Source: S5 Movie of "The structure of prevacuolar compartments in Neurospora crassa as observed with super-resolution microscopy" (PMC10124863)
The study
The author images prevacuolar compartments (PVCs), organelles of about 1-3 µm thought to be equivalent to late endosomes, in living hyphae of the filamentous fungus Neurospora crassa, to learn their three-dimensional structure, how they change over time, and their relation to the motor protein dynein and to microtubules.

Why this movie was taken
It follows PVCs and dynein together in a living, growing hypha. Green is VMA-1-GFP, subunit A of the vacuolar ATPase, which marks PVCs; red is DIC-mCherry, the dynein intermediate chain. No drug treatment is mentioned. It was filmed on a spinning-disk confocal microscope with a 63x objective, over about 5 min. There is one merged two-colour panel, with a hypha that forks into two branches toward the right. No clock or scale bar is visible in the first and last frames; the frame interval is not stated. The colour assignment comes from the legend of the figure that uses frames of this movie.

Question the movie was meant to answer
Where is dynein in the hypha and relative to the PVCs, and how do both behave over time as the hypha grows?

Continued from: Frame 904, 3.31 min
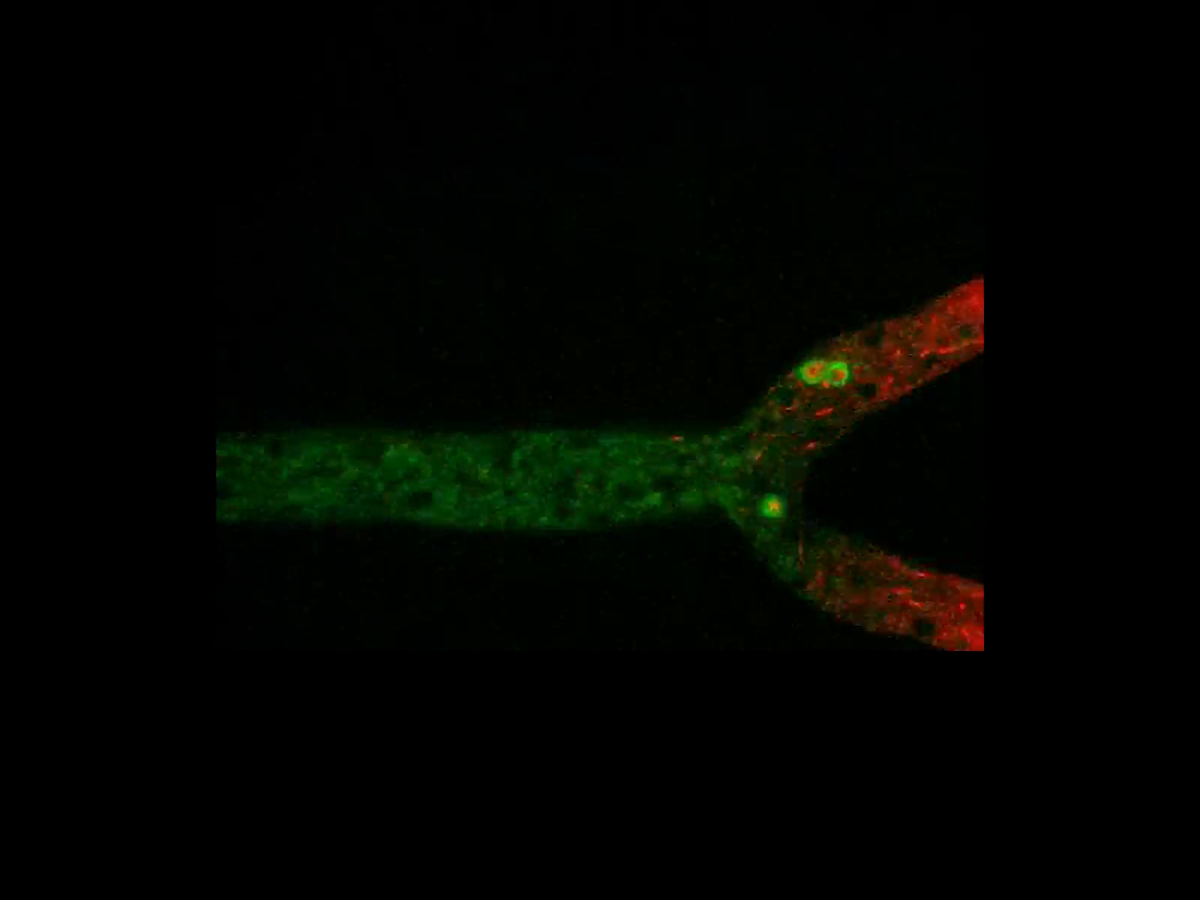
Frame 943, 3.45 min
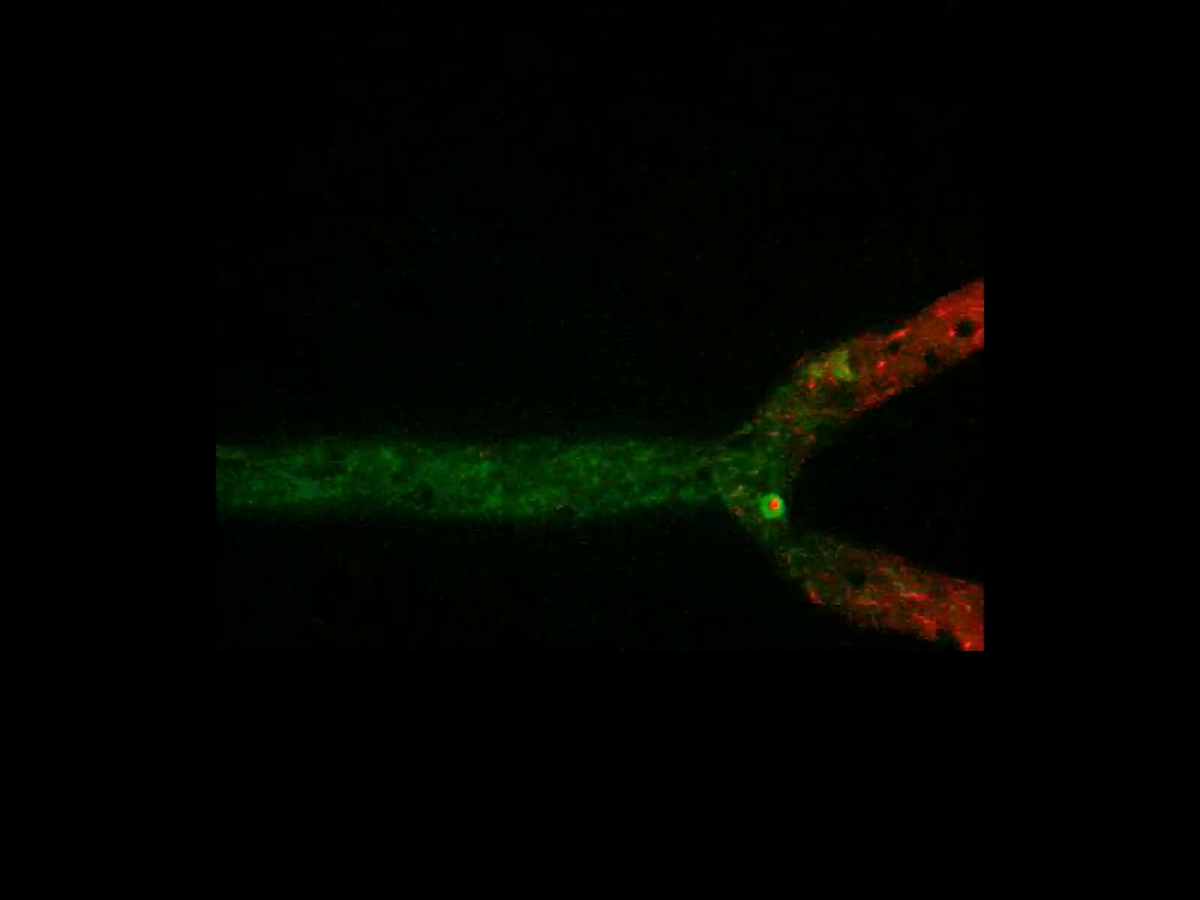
The hypha's transport remains stalled while the optical section moves to another depth: the PVC in the fork stays in place as the trunk's outline narrows further. This PVC sharpens into a VMA-1 ring around a bright, compact DIC-mCherry core, which ends smaller and off-centre. Signal enclosed by the ring again favours red material in the lumen over a dynein coat.

The paired PVCs blur into patches of mixed signal, the trailing one first. Earlier, the leading one lost its core first as the rounder PVC vanished. The reversed order fits a tilted pair crossed in the opposite direction, and strengthens the case that the fork PVC is the rounder one returning. A VMA-1 projection toward the hyphal edge emerges beside the leading patch, perhaps a bud or a neighbouring compartment; one plane cannot distinguish them.

Dynein streaks form along the outer edge where the trunk meets the pair's branch, then break up, probably on cortical microtubules. Neither they nor other streaks visibly move a PVC.

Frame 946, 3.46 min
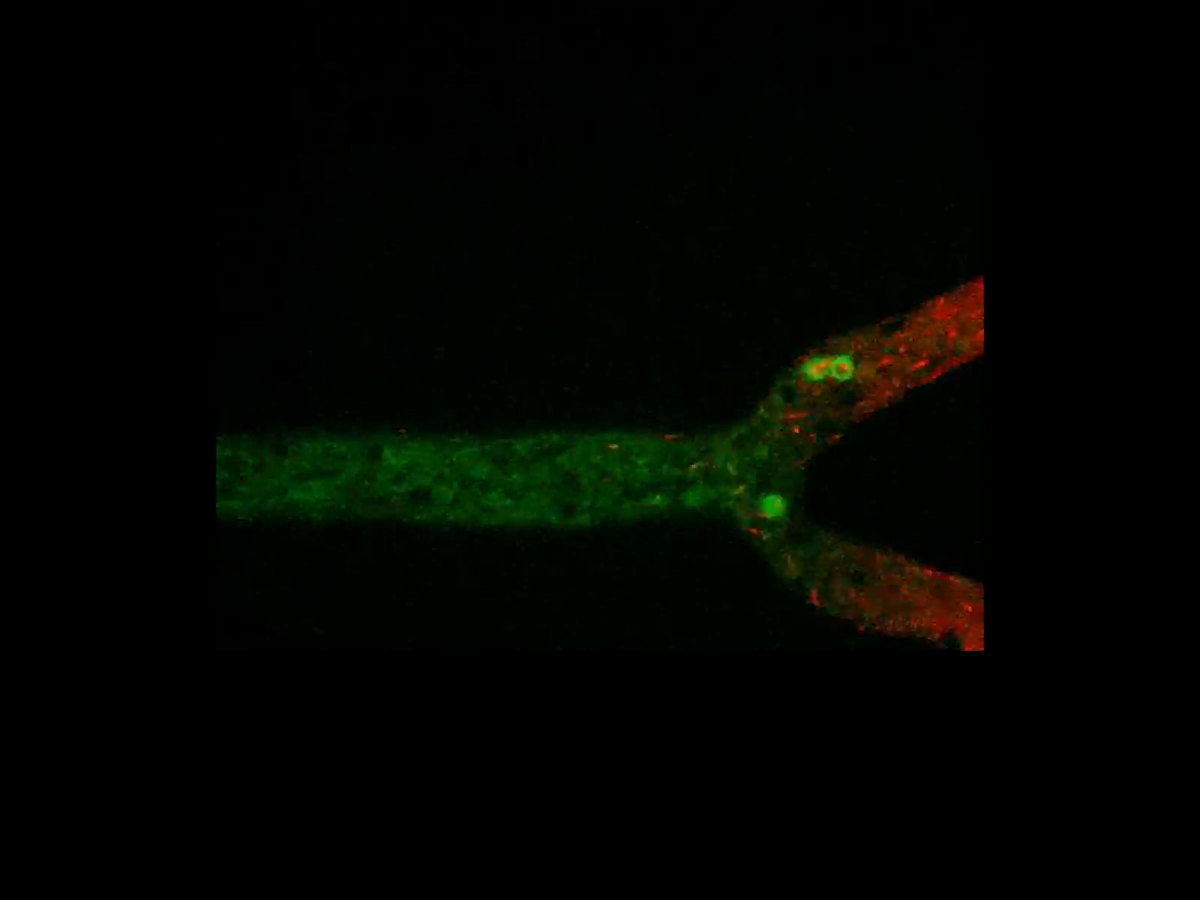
The hypha's PVCs stay essentially where they were, and the optical section has jumped to another depth again; simultaneous change in both PVC groups, the marker-free bodies and the trunk's width, within one frame, is too abrupt for transport or assembly. The paired PVCs return as touching VMA-1 rings around DIC-mCherry, still unfused, so their blurring was loss of focus rather than breakdown. The trailing core looks elongated, the leading one compact. No separate VMA-1 projection remains beside the leading PVC, which leaves budding unsupported.

The PVC in the fork does the reverse: it becomes a nearly uniform VMA-1 disc with only a trace of DIC-mCherry. A section through its cap would look like this, again favouring red signal enclosed in the lumen. It also weakens my earlier inference that PVCs differ in red content, because a cored PVC can look coreless at another depth.

Dynein streaks differ too, but this shift hides any real movement.

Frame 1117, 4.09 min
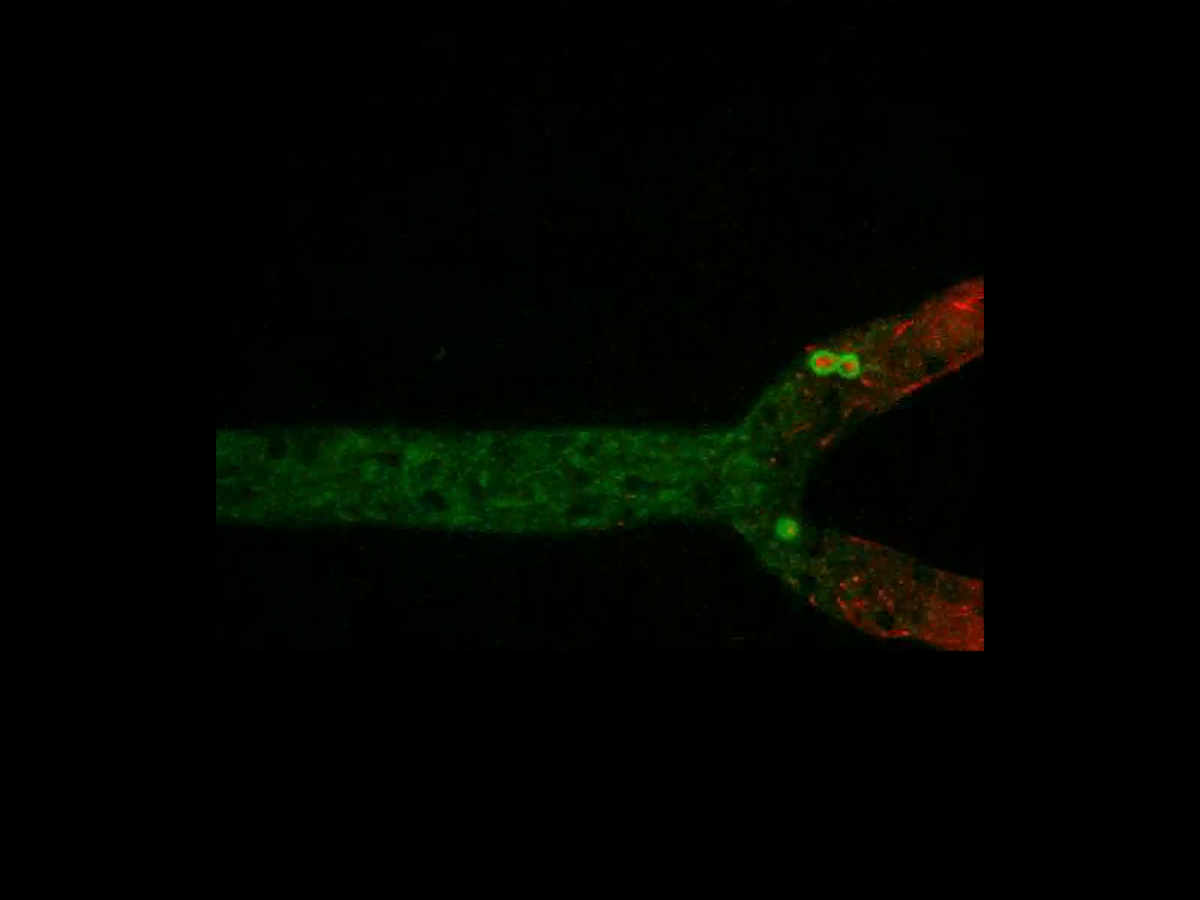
Tipward transport resumes in part, and this time unevenly. The rounder PVC moves from the fork into the base of the other branch, about half of the way in a short burst and the rest more slowly, covering about a quarter of the trunk's width. Cytoplasm in the trunk advances by roughly a sixth of its width, but a marker-free body farther along that branch stays nearly still, so uniform flow does not explain the advance; local flow at the fork or a tip-directed motor could. The paired PVCs hold nearly still, then creep forward at the end with the marker-free body ahead of them. Dynein streaks pass beside the pair earlier without carrying it along.

The rounder PVC dims, returns as a VMA-1 disc, and finally shows a small DIC-mCherry core, probably as focus changes. At the fork, a small VMA-1 ring with a dim centre persists for several frames without a core. A ring implies a cut through the interior, which restores support for PVCs differing in red content. The pair's cores stay enclosed and separate, with no fusion.

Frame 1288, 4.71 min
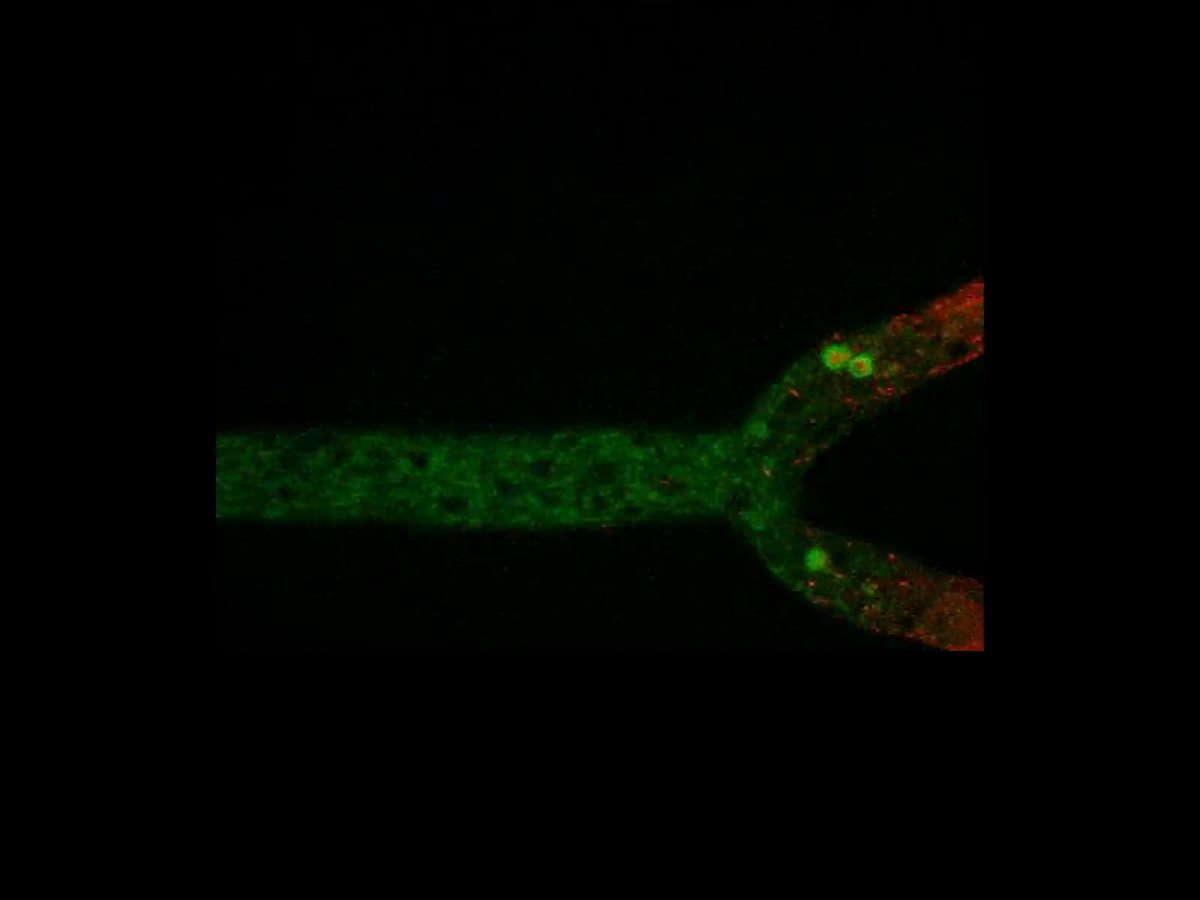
The hypha keeps carrying its contents tipward, faster in one branch. The rounder PVC moves steadily deeper into its branch by nearly half the trunk's width, roughly three times as far as the pair. A marker-free body ahead of it, nearly still before, now advances too, but only about half as far while it can be followed, and trunk cytoplasm moves by about a quarter of the trunk's width. Renewed flow therefore probably carries both, but the rounder PVC outpaces its surroundings, so uneven flow across the branch or a tip-directed motor remains possible.

The rounder and leading paired PVCs fade together midway. The leading one returns within a frame and the rounder over the next few seconds, while a small VMA-1 ring sharpens at the fork and then disappears. These opposite changes point to focus, and show that the ring is a separate organelle. It again lacks a clear DIC-mCherry core, supporting differences in red content among PVCs.

The paired PVCs pivot slightly but stay unfused. Dynein repeatedly forms short, thick streaks along the inner edge of their branch, without visibly pulling the pair backward. In the other branch, streaks curve around a round marker-free body for several seconds, perhaps on microtubules bending around a nucleus. Dynein stays richest tipward, but keeps fading at both branch bases.

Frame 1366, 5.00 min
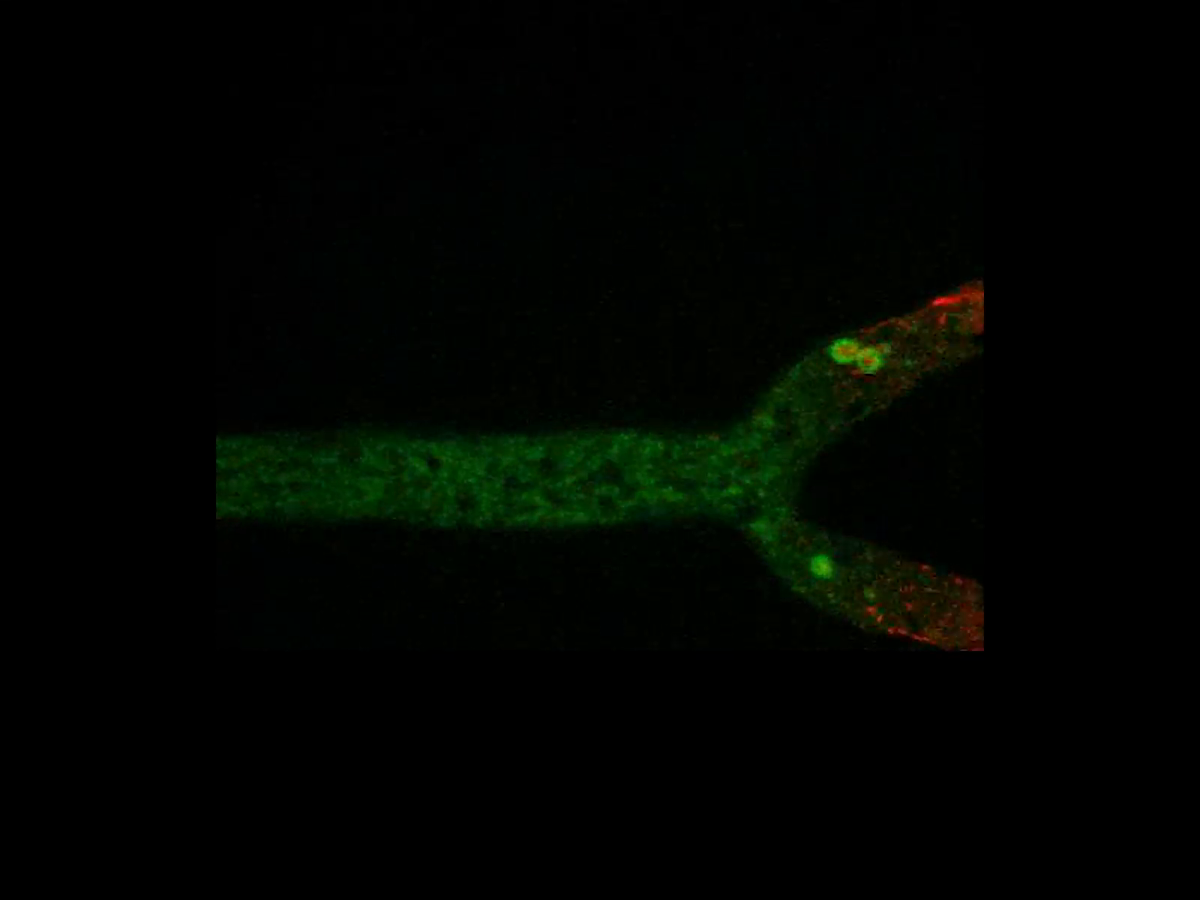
The hypha carries its contents tipward again, now at about the same pace in both branches. The paired PVCs hold still briefly, then advance about a tenth of the trunk's width, matching the rounder PVC, so its earlier lead has ended. Cytoplasm and marker-free bodies in the trunk move about as far as the PVCs. A single pace for organelles of different kinds, in trunk and branches alike, is what bulk flow would produce.

The pair keeps separate VMA-1 rings around DIC-mCherry cores, touching without fusing, while the rounder PVC remains mostly a VMA-1 disc.

Dynein's streaks near the fork fade, while bright ones form along the outer edges farther down both branches, probably on cortical microtubules. A short streak ends beside the leading PVC without reversing it. Over five minutes dynein stays richest tipward, but diffuse DIC-mCherry at the branch bases has fallen to roughly a tenth of its starting level. No PVC is seen in sustained backward transport, though brief contacts with dynein cannot be excluded.

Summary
The hypha behaves as a polarized transport tube that moves cytoplasm and organelles toward its growing ends, which lie outside the field. VMA-1-GFP marks PVCs and a diffuse pool filling the trunk, while DIC-mCherry is concentrated in the branches (0.00 min). By 1.51 min, a touching pair of PVCs has entered one branch and a rounder PVC has reached the fork. Marker-free bodies, probably nuclei or other organelles, drift with them, so bulk flow probably does most of the carrying. Transport nearly stalls by 3.30 min, then resumes unevenly from about 3.7 min, with the rounder PVC entering the other branch. Over five minutes the PVCs advance roughly one and a half to two trunk widths. The pair never visibly fuses, and changes between ring, disc and cored forms mostly reflect focus. Dynein streaks, probably on microtubules, travel mostly tipward throughout, even during the stall. Diffuse DIC-mCherry falls steadily, and by 5.00 min both branch bases are VMA-1-dominated.

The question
The movie answers partly. Dynein is clearly richest in the branches (0.00 and 1.51 min), with short streaks elsewhere, often along the hyphal edge. Streaks move tipward about five times as often as backward, and the fastest outrun the PVCs several-fold. DIC-mCherry also lies within VMA-1 rings (1.51 and 3.46 min), but one optical plane and a fluorescent tag cannot show that this is working dynein. PVCs move tipward, stall (3.30 min) and move again, dividing between branches (5.00 min). No PVC shows sustained backward transport, and a streak that ran backward from the rounder PVC left it moving forward (1.6 to 1.9 min). Brief dynein contacts cannot be excluded. Growth itself is not seen because the tips are out of view, so its link to PVC movement is inferred.

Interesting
1. Dynein streaks behave like plus-end comets rather than cargo-bound motors. In this fungus, EB1 comets run mainly tipward, with some moving backward, about four times faster than elongation (PMC3741187). Tipward movement is fairly certain; the plus-end reading is a guess. Image DIC with MTB-3 or tubulin.

2. The dynein-rich zone recedes from the fork as VMA-1 spreads into the branches (compare 0.00 and 5.00 min). DIC-mCherry drops about ninefold at a branch base, but only three- to fourfold beside the travelling pair, where VMA-1 hardly changes. The gradient therefore probably rides tipward with the cytoplasm while mCherry bleaches. Confidence is moderate, as focus shifts and early saturation interfere. Track tips and dynein together, with free mCherry as a bleaching control.

3. Several PVCs hold a DIC-mCherry core, while a small ring at the fork lacks one. A three-dimensional view in the same study also shows red signal enclosed by a VMA-1 shell. Some red tags are cleaved from their fusions and accumulate in lysosomes (PMC10085801), so content may reflect PVC age. An enclosed core is likely; degradation is a guess. Test with immunoblots and autophagy mutants.

4. Transport stalls, then favours one branch before evening out. Changing growth or pressure in each tip could redirect flow. The pace change is fairly certain; its cause is not. Measure both tips' growth alongside tracked inert particles.

